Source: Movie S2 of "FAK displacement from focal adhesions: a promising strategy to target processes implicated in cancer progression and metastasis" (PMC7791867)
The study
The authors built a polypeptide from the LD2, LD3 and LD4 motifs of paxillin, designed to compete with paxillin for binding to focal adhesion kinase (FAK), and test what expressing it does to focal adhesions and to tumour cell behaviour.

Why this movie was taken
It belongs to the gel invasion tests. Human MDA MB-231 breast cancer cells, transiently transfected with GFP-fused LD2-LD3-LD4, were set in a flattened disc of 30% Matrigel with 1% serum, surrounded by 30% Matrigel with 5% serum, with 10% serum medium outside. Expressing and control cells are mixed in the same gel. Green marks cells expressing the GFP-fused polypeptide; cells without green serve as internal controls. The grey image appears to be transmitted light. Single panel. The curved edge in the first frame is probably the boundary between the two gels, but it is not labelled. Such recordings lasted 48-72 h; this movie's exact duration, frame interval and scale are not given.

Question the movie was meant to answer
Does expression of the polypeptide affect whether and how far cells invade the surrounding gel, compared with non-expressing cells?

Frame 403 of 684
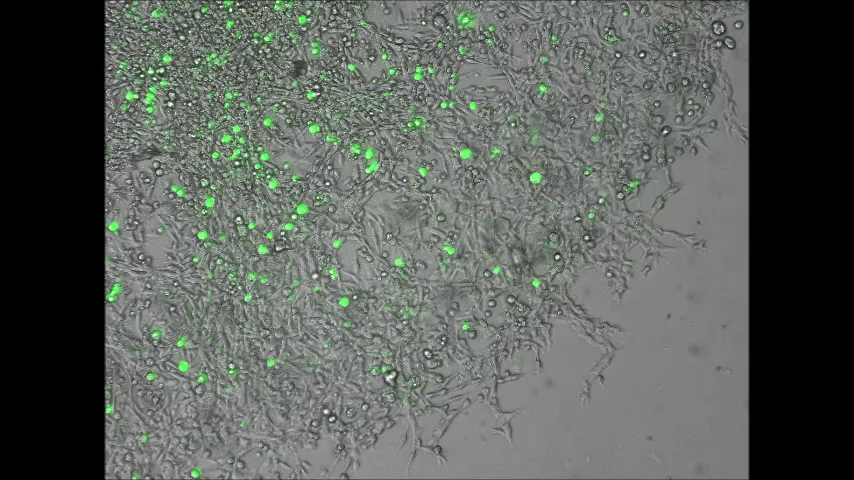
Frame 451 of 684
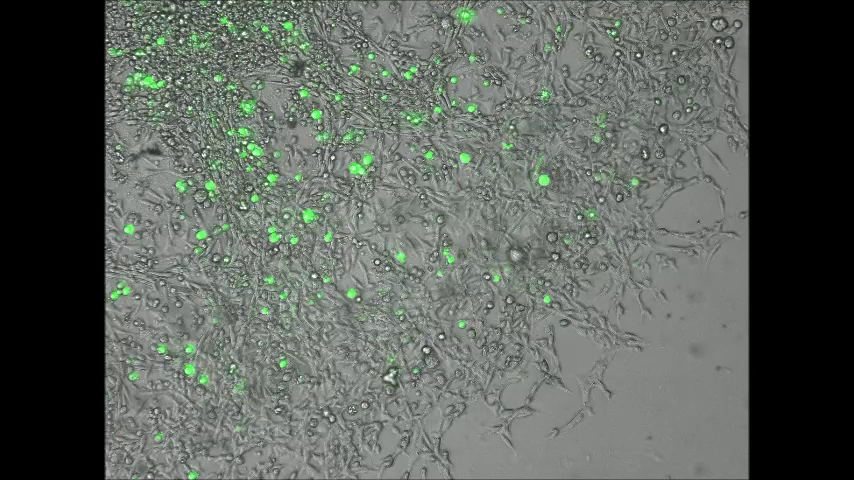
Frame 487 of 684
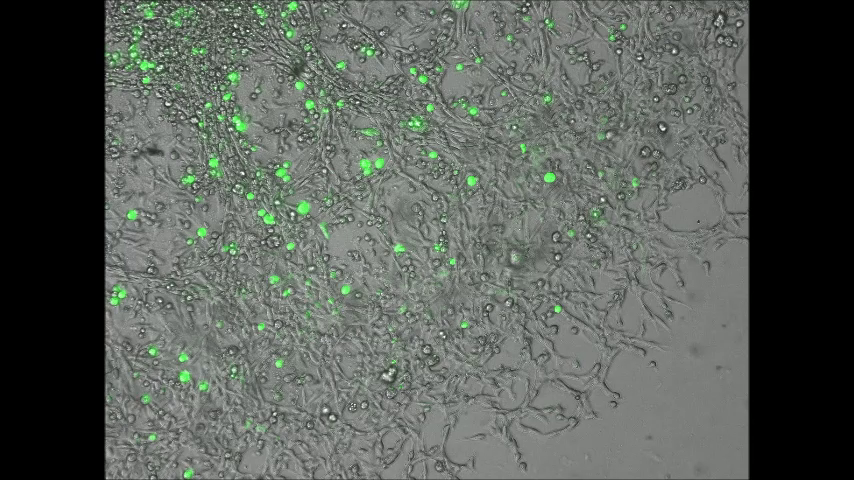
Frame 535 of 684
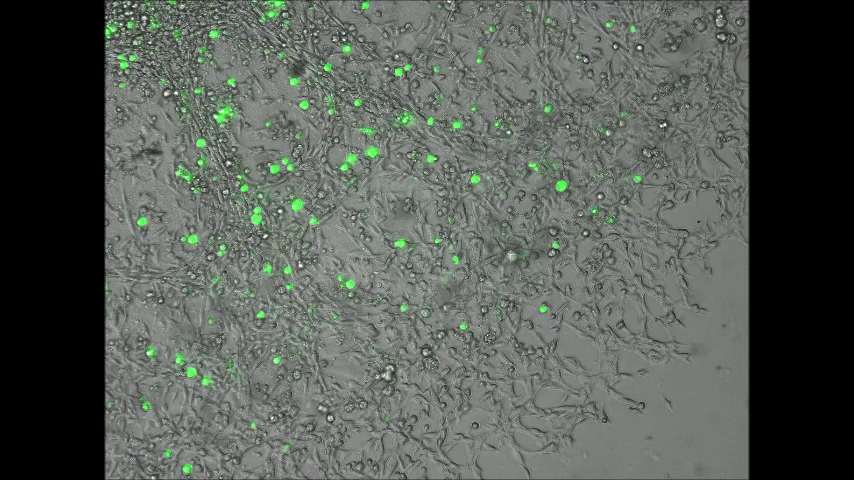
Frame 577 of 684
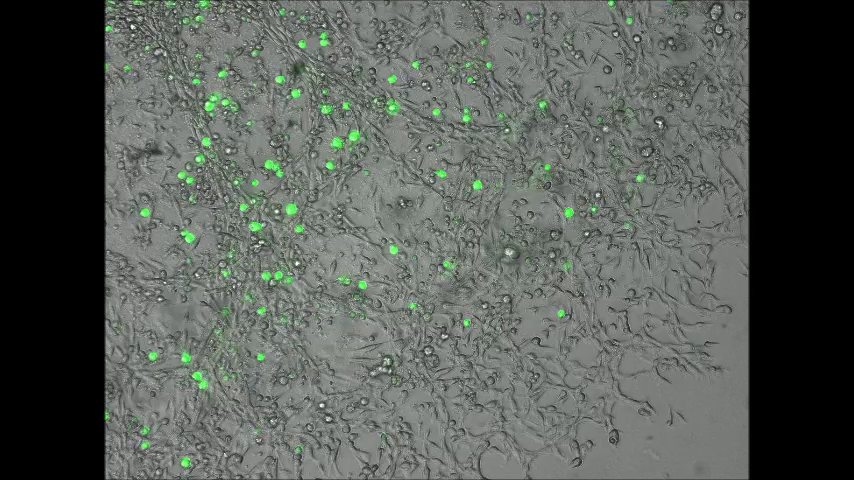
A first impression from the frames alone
Expressers spread and round again, and brightness appears to follow shape. Seen: one apparent expresser is round around 451-465, a thin dimmer spindle at 485-487, and a round brighter body at nearly the same place by 504-535. Another stays spindle-shaped and mottled from about 465 to 535. Inference: a flat cell spreads the same GFP over a thinner optical path, so brightness may partly be a consequence of rounding rather than its cause. This challenges the dose-threshold reading in my summary. It also suggests that some expressers keep usable adhesions intermittently.

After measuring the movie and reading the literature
One cell dims when stretched, brightens when round
One tumour cell making the FAK-blocking green protein stretched out for three exposures and rounded up again; it looked about a third dimmer while stretched although its total green did not change, and four of six cells seen changing shape dimmed when long.

What could not be tested comes first: no thickness or volume signal, no adhesion marker, no GFP-only movie, and no raw data behind the paper's bars. The claim is therefore about shape and apparent brightness, not about cause.

The first reader saw an expresser go from round to a thin dim spindle and back, and suspected that brightness was following shape. For that cell this holds. The movie repeats each exposure for six file frames, and I followed the cell once per exposure. It is compact to 469, a spindle at 481 and 487, and compact at 493, in an unbroken chain. While long, its peak green falls from about 122 to 68-93 and its mean from 73 to 49-58, its area grows, and its summed green stays put (5849 +- 366 against 5510-6310). A fixed aperture and two other thresholds agree; a neighbour and the whole field do not dip.

How general is it? A search that recovers this cell gave 30 candidates. Of the 28 I viewed, six are single cells changing shape, and only this one makes the full round trip. Mean green is lower when long in four of six; summed green is within 7% in five of six. The linker barred large jumps in summed green, so the second figure is partly built in.

Other results go against a simple rule. The second cell named by the first reader stays a spindle from 463 to 535 while its peak rises from 80 to 103, with little relation to aspect ratio and a flat total. Its height or focus may have changed. Its later rounding is only suggestive: a round body with the same total appears at 547, but 7% of objects match that closely by chance. Across fragmentary tracks, aspect ratio explains about 1% of the variation in mean green. A HeLa cell that collapsed measured dimmer, on a saturated display.

The paper sorts expressers by GFP intensity, with no shape or thickness correction mentioned in the passages read, and plots low/high bars in Fig. 6. By mean green, this one cell would move from the 65th to the 32nd percentile and back; by summed green it stays at the 59th. That is a fair caution, not evidence against the dose effect.

Whether the cell regained adhesion is unknown; the sheet was opening beside it, so it may have been pulled. Projection bias in widefield images is documented, for bacteria, in PMC11368818. What remains is a clear single-cell example of a known optical effect.

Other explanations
1. Spindle and round body in A are different cells. For: 9.8 px step at 487-493. Against: continuous chain, matching integral, two linkers agree. About 5%.
2. GFP content truly falls and recovers, shape following. Against: flat integral in mask and aperture. Under 5% for A; not excluded for track 166 (integral 0.82).
3. Focus, gain or bleaching. Against for A: neighbour and field total stable, sharp spindle. Under 5% for A. For cell B, slow change of height or focus is a live explanation of the brightening at constant total.
4. Passive deformation: the sheet opens into a clearing beside A as it stretches. Not excluded; about 35% as cause of the stretch, untested.
5. Mitosis or early death as cause of rounding. A is compact for most of the record without a division and keeps its GFP to at least 583. About 10%.

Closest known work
Nearest opened: PMC11368818 (opened at search passages): projection and diffraction in widefield images bias estimates of cell size and intensity. Same principle; differs in being bacteria and simulation. Left as new: one human cancer cell expressing a FAK-displacing polypeptide in which the effect can be followed there and back.
PMC7791867 (opened, source): same cells; high/low GFP classes, no within-cell shape versus brightness.
PMC3958421 (opened at search passages): FAK mutant unable to bind paxillin reduces adhesion, migration, invasion; discussion cites FAT over-expression delaying spreading and FRNK affecting spreading; no single-cell shape/GFP tracking in those passages.
PMC8070677 (opened at search passages): peptide altering FAK-paxillin in melanoma reduces migration and matrix degradation; no shape/GFP time course seen.
PMC11871066 and PMC13345270: abstracts in search results only, not opened.
That rounded adherent cells look brighter in widefield is general knowledge; I did not find a paper stating it for this assay.

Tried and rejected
- First automated search: 58 excursions, median round/elongated peak ratio 1.02. It missed cell A; the five inspected were one touching pair, one debris-like fragment, one granular object, one dim body and one edge-cut object. Not counted.
- Second: 3 candidates (one touching pair, two dim bodies), again missed A. Not counted.
- Third: recovers A; 30 candidates, 28 viewed, 6 judged single cells by eye. Used, with that manual selection and the linker's limit on integral jumps stated. Cell B is not among them. Over all 30 the elongated/round ratios scatter about 1, as expected when most are neighbours.
- Between-track relations: median aspect ratio vs mean GFP rho -0.38, vs integrated -0.26 (intervals overlap, so no demonstrated difference); time elongated vs integrated -0.01; step size vs integrated 0.02. Not read as evidence for or against dose: fragmented tracks, threshold effects.
- My earlier reading of cell B as following shape was weakened by a check.
- Movie S1 integrals (75k to 32k; about 44k to 82k) not read as GFP content because the display clips.

